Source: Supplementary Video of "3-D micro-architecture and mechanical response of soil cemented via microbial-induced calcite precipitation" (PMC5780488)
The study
The authors use urease activity from the soil bacterium Sporosarcina pasteurii (freeze-dried, then rehydrated) to split urea and form calcium carbonate (CaCO3) that binds sand grains. They test the strength of the treated sands and examine the shape and arrangement of the mineral bonds.

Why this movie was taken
It gives a real-time view of the process in a transparent physical model of a porous medium made of PDMS (a silicone polymer). Time-lapse video microscopy; a single panel. The circular objects are PDMS grains standing in for sand; trapped gas bubbles are also present between them. The model holds a urease-rich solution, into which dissolved calcium and urea are introduced by flow. No fluorescent marker is described; CaCO3 particles appear whitish in the paper's figure. The paper's stills from such imagery span 18 s, but the time covered by this file, the frame interval and the scale are not stated. No clock or scale bar is visible in the two frames checked. The exact enzyme preparation used in this model is not specified.

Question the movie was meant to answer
What happens in the pore space when calcium and urea enter, and if mineral particles form, when, where and how do they build up?

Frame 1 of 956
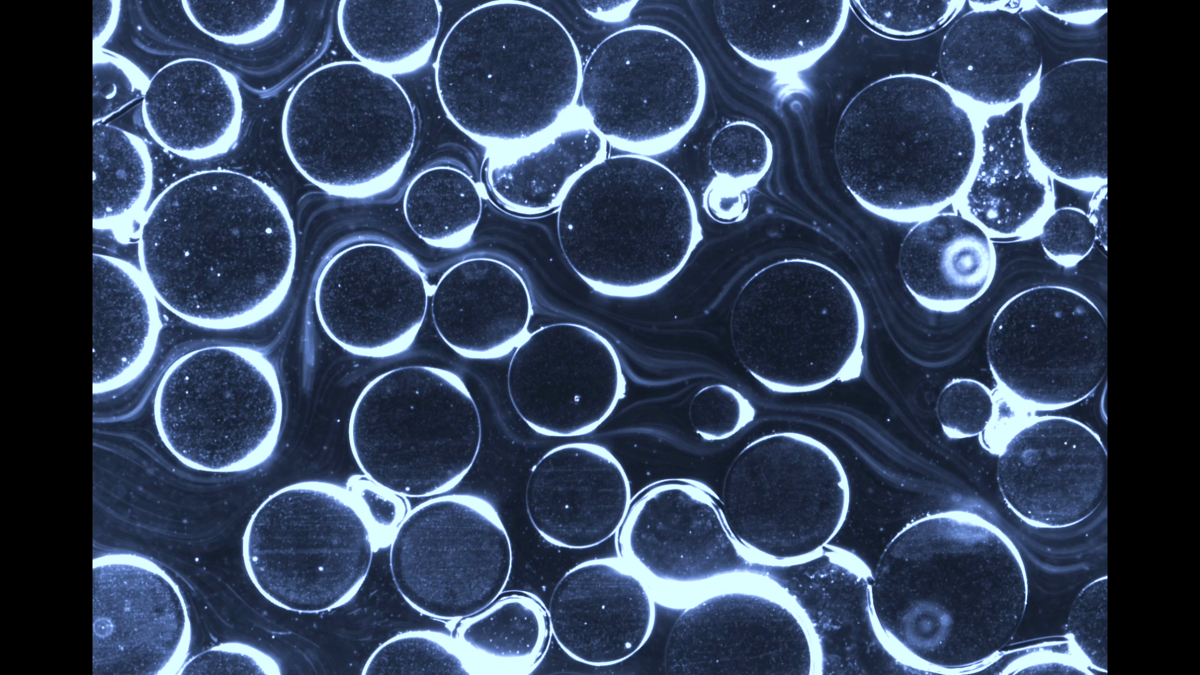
Urease, the enzyme *Sporosarcina pasteurii* makes in abundance, here works inside an artificial soil: round PDMS grains stand in for sand, and the urease-rich solution fills the pores between them. Urease splits urea into ammonia and carbonic species; the ammonia raises the pH, shifting the carbon toward carbonate, which with incoming calcium can exceed CaCO3 solubility. In real sand, mineral deposited at grain contacts glues grains together. The experiment asks where particles first form when calcium and urea meet the enzyme, and whether they drift or attach.

Flow is already established, because faint, smooth filaments wind around the grains without breaking up. That suggests laminar flow, in which reagents would mix mainly by diffusion between neighbouring streams. The filaments may be refractive differences between solutions, or the paths of fast-moving suspended matter or new mineral drawn out during the exposure; one frame cannot tell. Sharp specks are sparse in the open channels, but fast particles would not look like specks, so precipitation can't be ruled out. Small pointed lumps already sit on the right-hand sides of several central grains. They could be early deposits, but curved PDMS and gas interfaces also scatter strongly, so I treat them as the starting baseline rather than as cement. Gas bubbles wedged between grains block some pores and divert flow.

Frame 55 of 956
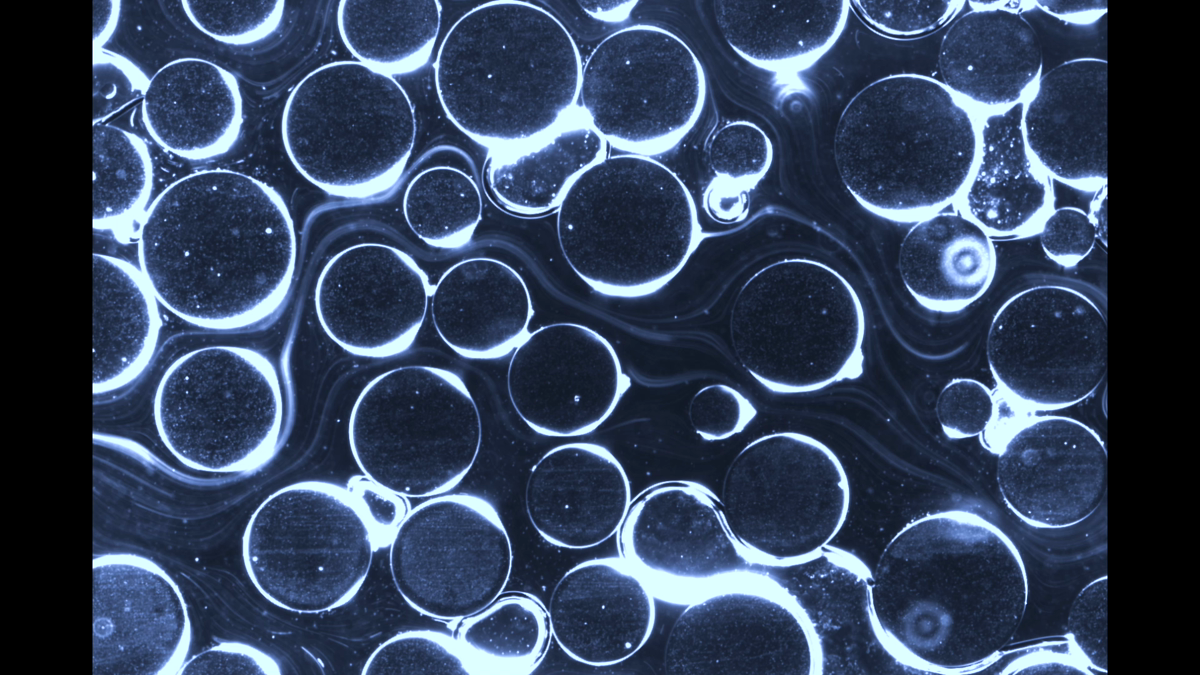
Flow carries its scattering material along new paths, and it has probably been running unseen throughout: filaments and specks are identical through frame 53 and all change together by frame 55, so the recording held one image rather than showing liquid at rest.

A brighter, continuous band now enters from the left edge, wraps the nearby grain and threads upward between its neighbours, replacing the hairpin-shaped trace there. Specks among the upper-left grains become short streaks, supporting movement. The band may mark a boundary where the two solutions meet and diffuse together. Its added scattering could be very fine new CaCO3, if carbonate is already available or urease supplies it quickly, but a refractive-index difference would look similar.

The pointed lumps on the central grains keep nearly the same size, although a fine trace now streams from one upper-central grain. No distinct particles accumulate, so there is no sign yet of growing, attached cement.

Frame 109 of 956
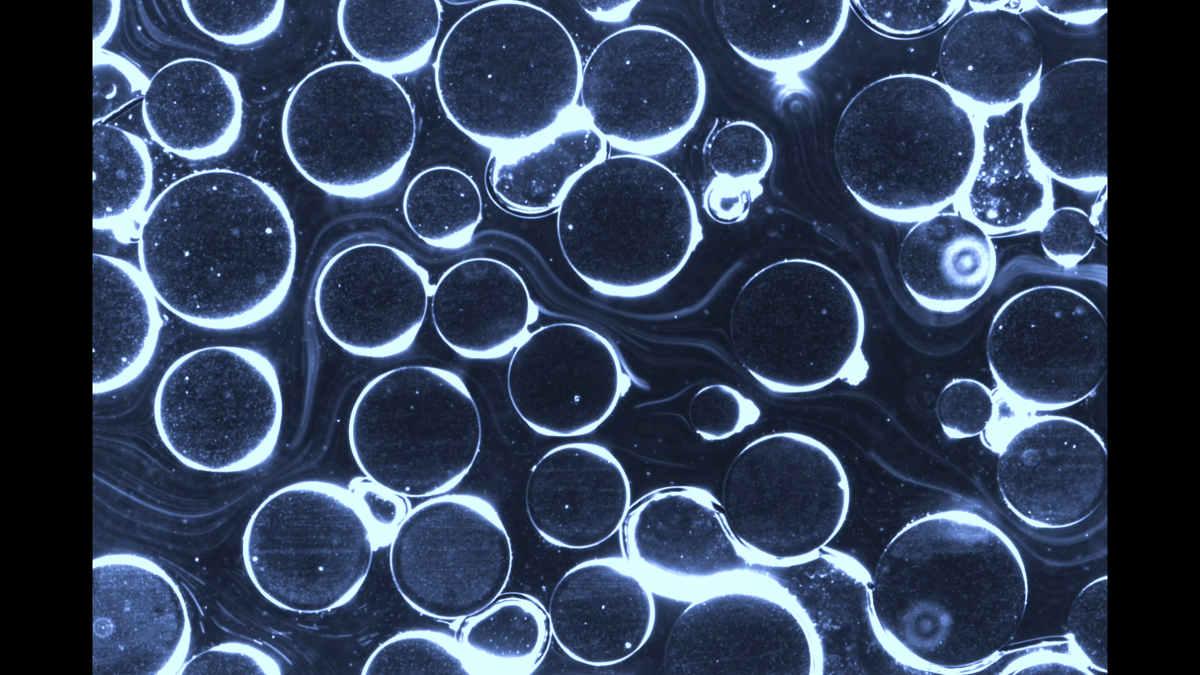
The flow sweeps its scattering material onward, and small bright caps on several grains enlarge. The band wrapping the left-hand grain is gone, and a fainter one now curves around the next grain inward, so that brightness was transported fluid or suspended material, not attached cement. The change again comes as one jump between held images, so it gives no speed.

The bright lump in the lee of the small central grain nearly doubles in area and that on the large central-right grain also grows. Both sit on the right-hand sides, one neighbouring cap is drawn into a tail pointing right, and together they suggest sheltered wakes if flow runs rightward. Slow fluid there would give urease time to supply carbonate and let fine CaCO3 collect. That makes early mineral plausible, but trapped suspended matter could also build up in wakes. A trace trailing from one upper-central grain shrank to a stub, so some of this material is not firmly anchored. The free edge of the lower-central gas bubble has also drawn in slightly, so the gas is not a fixed boundary.

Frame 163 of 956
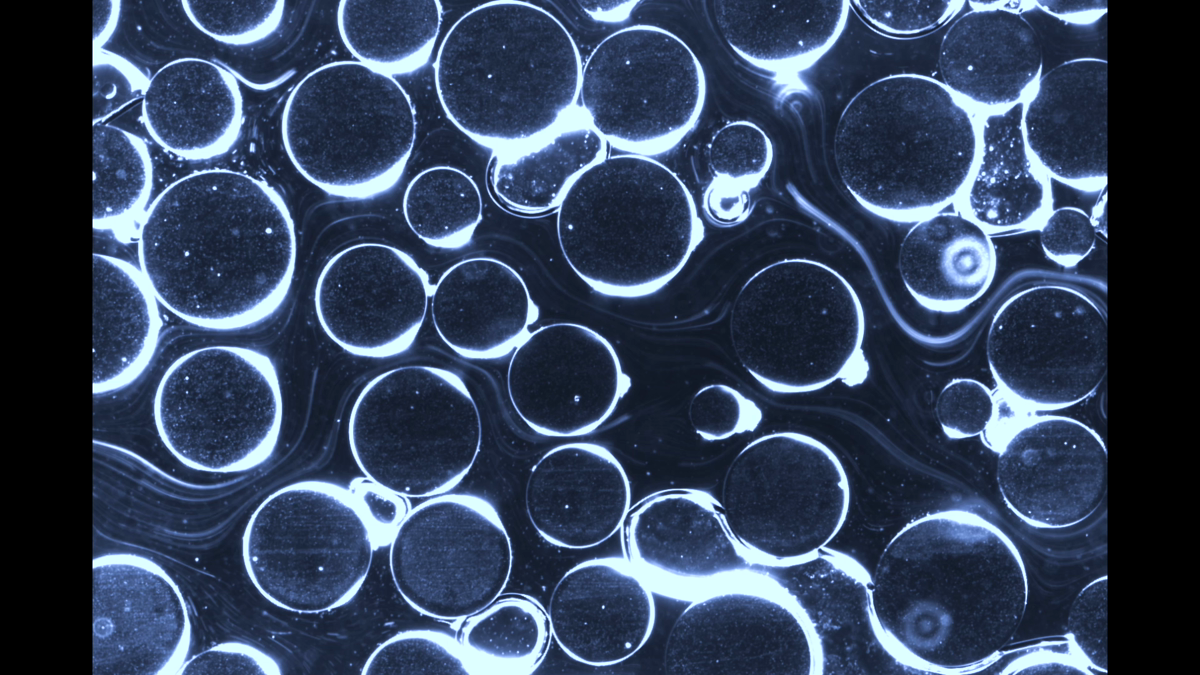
Flow now carries scattering material as separate, elongated strands, while the caps on the grains stay put and one thickens. Between the central and right-hand grains, a bright strand appears with a distinct trailing end and bends along the pore. Another enters at the left edge, and a short tail streams rightward from a small upper-left grain. Abrupt ends fit fast-moving clumps smeared along their paths during the exposure, perhaps of new CaCO3 shed from upstream wakes, better than a steady solution boundary. Intermittent inflow of a liquid with a different refractive index could still look similar.

The free tail on one central grain has gone, but its cap remains. The lee cap on the small central grain gains about a third in area, while that on the large central-right grain grows only slightly, so retention is uneven. Material thus divides into a retained fraction on the lee sides and a mobile one. Whether urease made either here remains unproven. The image again held still until a single jump, which gives no direct flow speed.

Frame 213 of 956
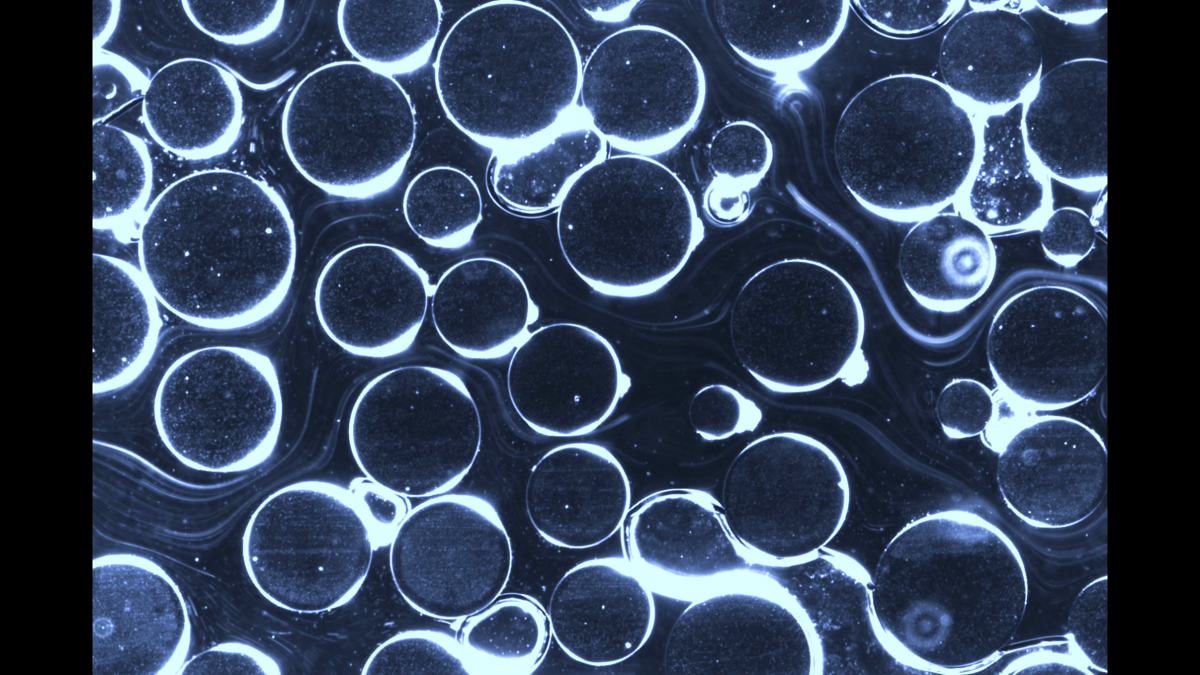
The reaction and the flow can't be followed over this interval, because the recording holds one image. Even the free strands and specks, which moving liquid would displace, keep their exact places from frame 163 to frame 213. The unchanged grain caps are therefore no evidence that mineral growth has paused or that the caps resist flow; urease may well have kept splitting urea between the captured images.

The held view does bear on what the caps are. Those on the small central grain and the larger grain beside it have lumpy, uneven outlines, unlike the smooth rims of the gas bubbles and bare PDMS. That fits clumped solid particles, plausibly CaCO3 gathered in the sheltered wakes, better than a diffuse refractive-index gradient, which should have softer edges. It doesn't show whether the particles formed there or were carried in and trapped, and contrast alone can't identify the mineral.

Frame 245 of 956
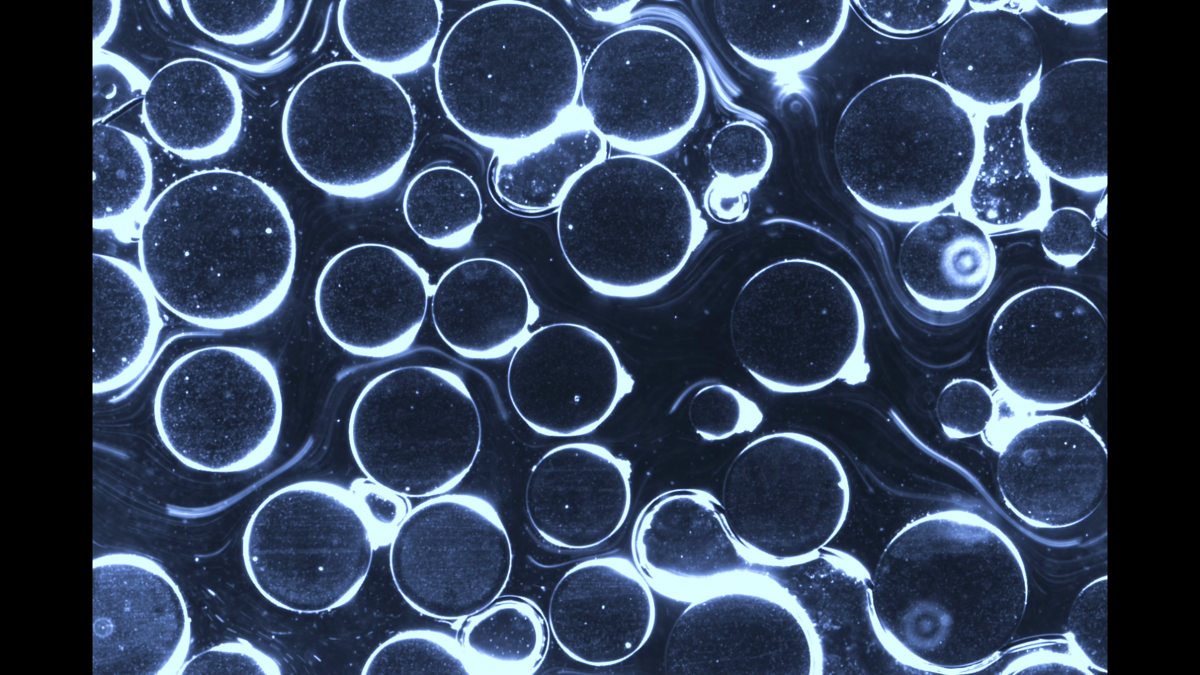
Flow now carries more, and apparently coarser, suspended material through the pores, while a small new deposit lodges on a central grain. Bundles of bright streaks sweep past the upper-central grains and the upper-left grains, and others bend through the left and right channels. Many are narrow, parallel and blunt at both ends. That supports particles or aggregates smeared along their paths during each exposure, with bundles where several travel together. They could be CaCO3 formed as urease supplies carbonate, or aggregates shed upstream.

The grain just left of the lower-central gas bubble gains a lumpy knob on its upper right, where its rim had been smooth. Older lee-side caps keep nearly the same form as the surrounding streaks change, supporting retention. Capture of passing particles could explain the knob as readily as growth in place. The bubble's edge makes its largest retreat so far from that grain, by about a tenth of the grain's diameter, opening liquid-filled space between them, so local flow may have shifted.

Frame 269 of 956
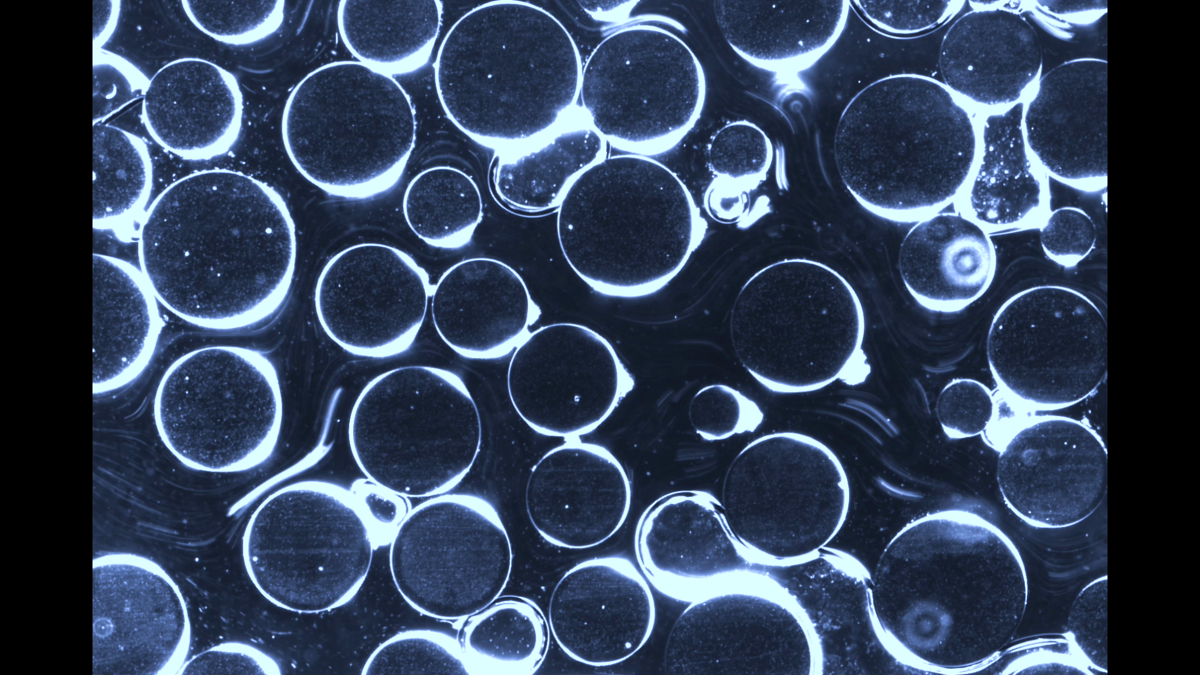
Suspended aggregates are being caught and released, so the deposits around the grains turn over rather than simply growing. The knob I described as lodged on the grain left of the lower-central bubble is gone, leaving a smooth rim, so that capture was only temporary. A bright bridge now spans the narrow gap between the same grain and the one above it. A bulky mass also appears beside the small bubble under the upper-right-central grain. Its ends are drawn into short parallel strokes, so it was sliding past the bubble during the exposure, though more slowly than particles in the open channels.

The bridge's appearance between two images suggests trapping of aggregates, perhaps CaCO3 formed upstream by urease activity, more than growth in place, though the image interval is unknown. It sits where cement would bind sand, but could yet wash out. The older lee-side caps keep their lumpy outlines, so they remain better anchored or sheltered. Streaks in the open pores are shorter than before while the stationary grains keep their brightness, so flow has probably slowed rather than the exposure.

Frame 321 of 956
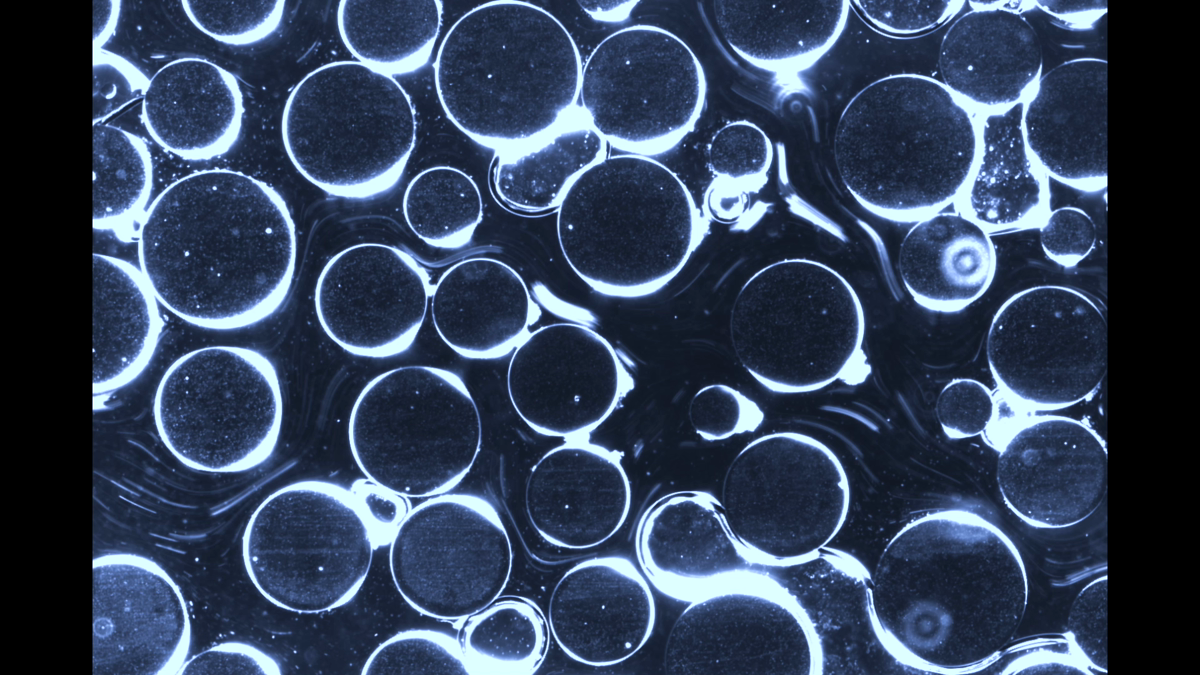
Suspended aggregates now add to existing deposits, so retention is starting to outweigh release at some sites. The bridge between the grain left of the lower-central bubble and the grain above it has survived and broadened over both surfaces, the first sign that material at a grain contact persists rather than washing out. A ragged knob is back on that lower grain's upper right, where the earlier one was lost, so local flow probably keeps delivering particles there. The cap on the upper grain also becomes rougher, with fragments along its lower edge.

Piecemeal, uneven enlargement fits aggregates catching on earlier deposits, although urease-driven CaCO3 growth could be binding them as well. Thick, blunt streaks beside the central pair and upper-right grains show coarse material still in transit. A mass again lies beside the small bubble with its ends drawn along the flow, so this is probably a route for passing aggregates rather than a deposit. The cap on the small central grain barely changes, so accumulation is selective. None of this yet shows load-bearing cement.

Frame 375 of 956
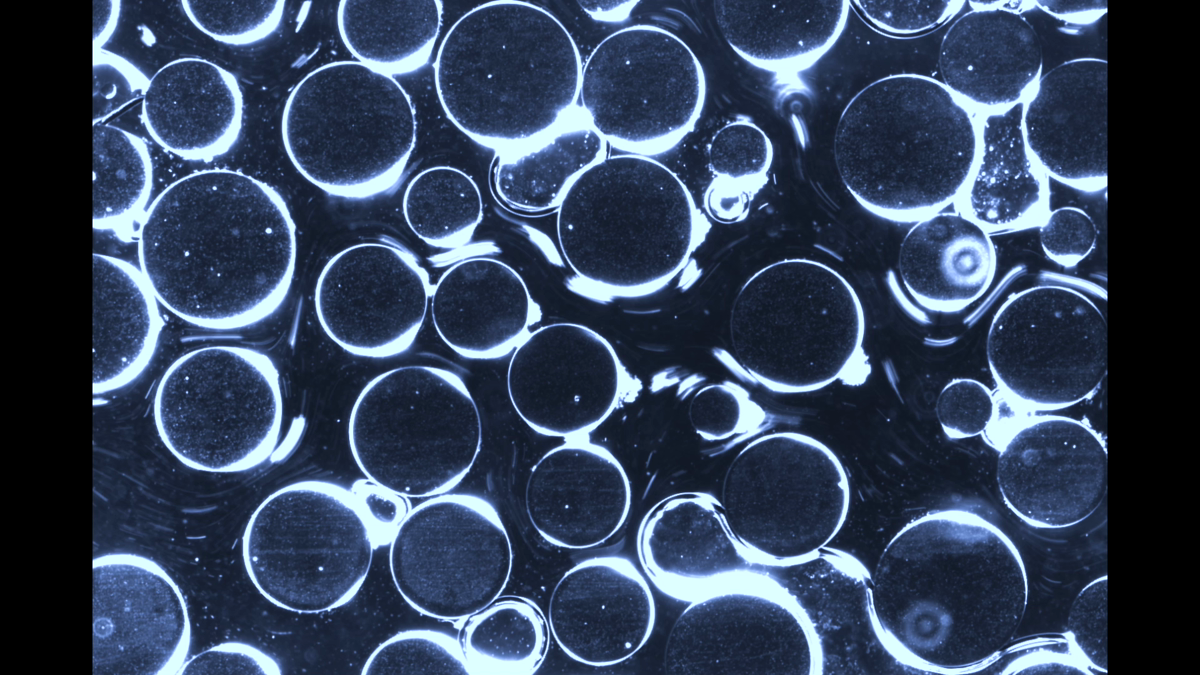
Coarse aggregates now travel through most of the pore network, so material is being moved faster than it is being fixed at several sites. Short, thick, blunt streaks curve around the large central grain, the right-hand grains and the left-hand channel. A loose train of them runs from the ragged cap beside the central channel toward the small central grain. They may be CaCO3 flocs formed upstream by urease activity and passing through, or pieces shed from that cap; a single jump between held images cannot separate these.

The mass beside the small bubble has moved on, and the knob on the grain left of the lower-central bubble is lost again, so my view that retention was starting to win holds only locally. The bridge above that grain remains, and the ragged cap on the grain over it now extends as a granular fringe, as if particles were catching on earlier ones. The small central grain keeps its cap while streaks sweep past, which supports firmer anchoring or shelter there.

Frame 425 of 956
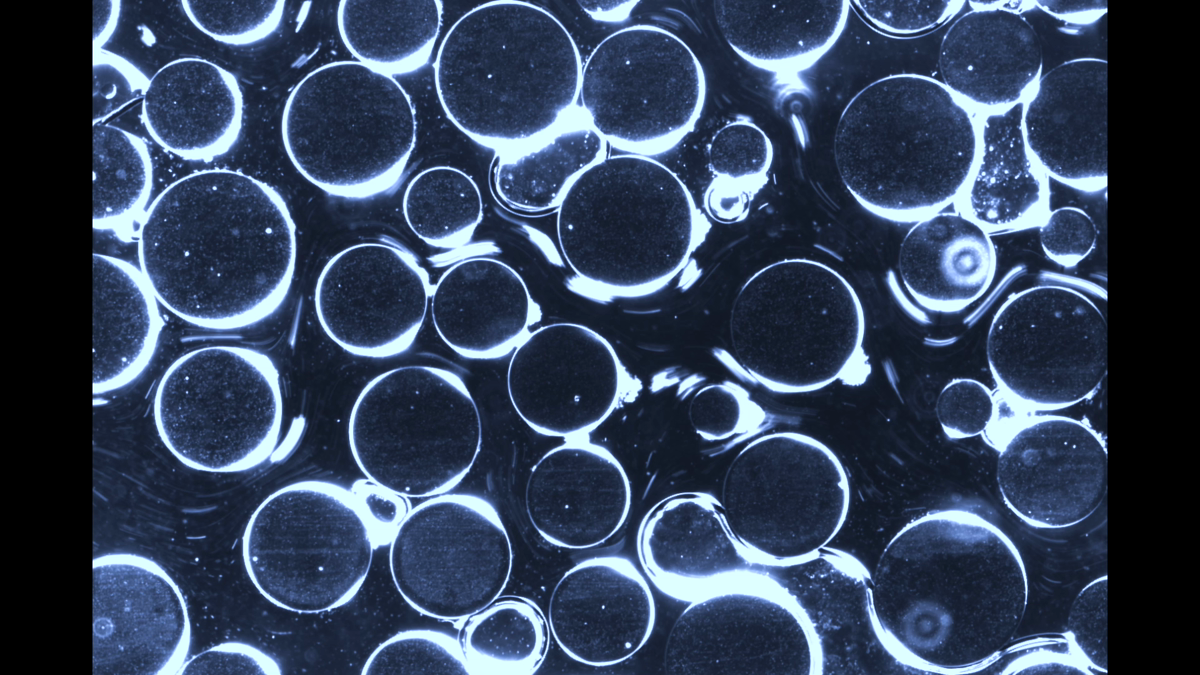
The system's progress is hidden over this interval: the recording holds one image, with even the mobile streaks keeping their exact places from frame 375 to frame 425. The persistence of the bridge and caps here therefore says nothing about their strength, and urease may have kept supplying carbonate unseen.

The held view does suggest how flow sorts the material. If each streak is one particle's path during a shared exposure, longer streaks mean faster transport. Long ones curve through the narrow passage between the right-hand grains, while much shorter ones lie in the wider pore below. The lumpy caps on the large central-right grain and the small central grain instead have sharp, unsmeared outlines, so they were nearly still beside moving liquid. That fits aggregates, probably CaCO3, passing through fast throats and lodging where grains shelter them. It doesn't show where the mineral first formed, nor that it has bonded to the grains.

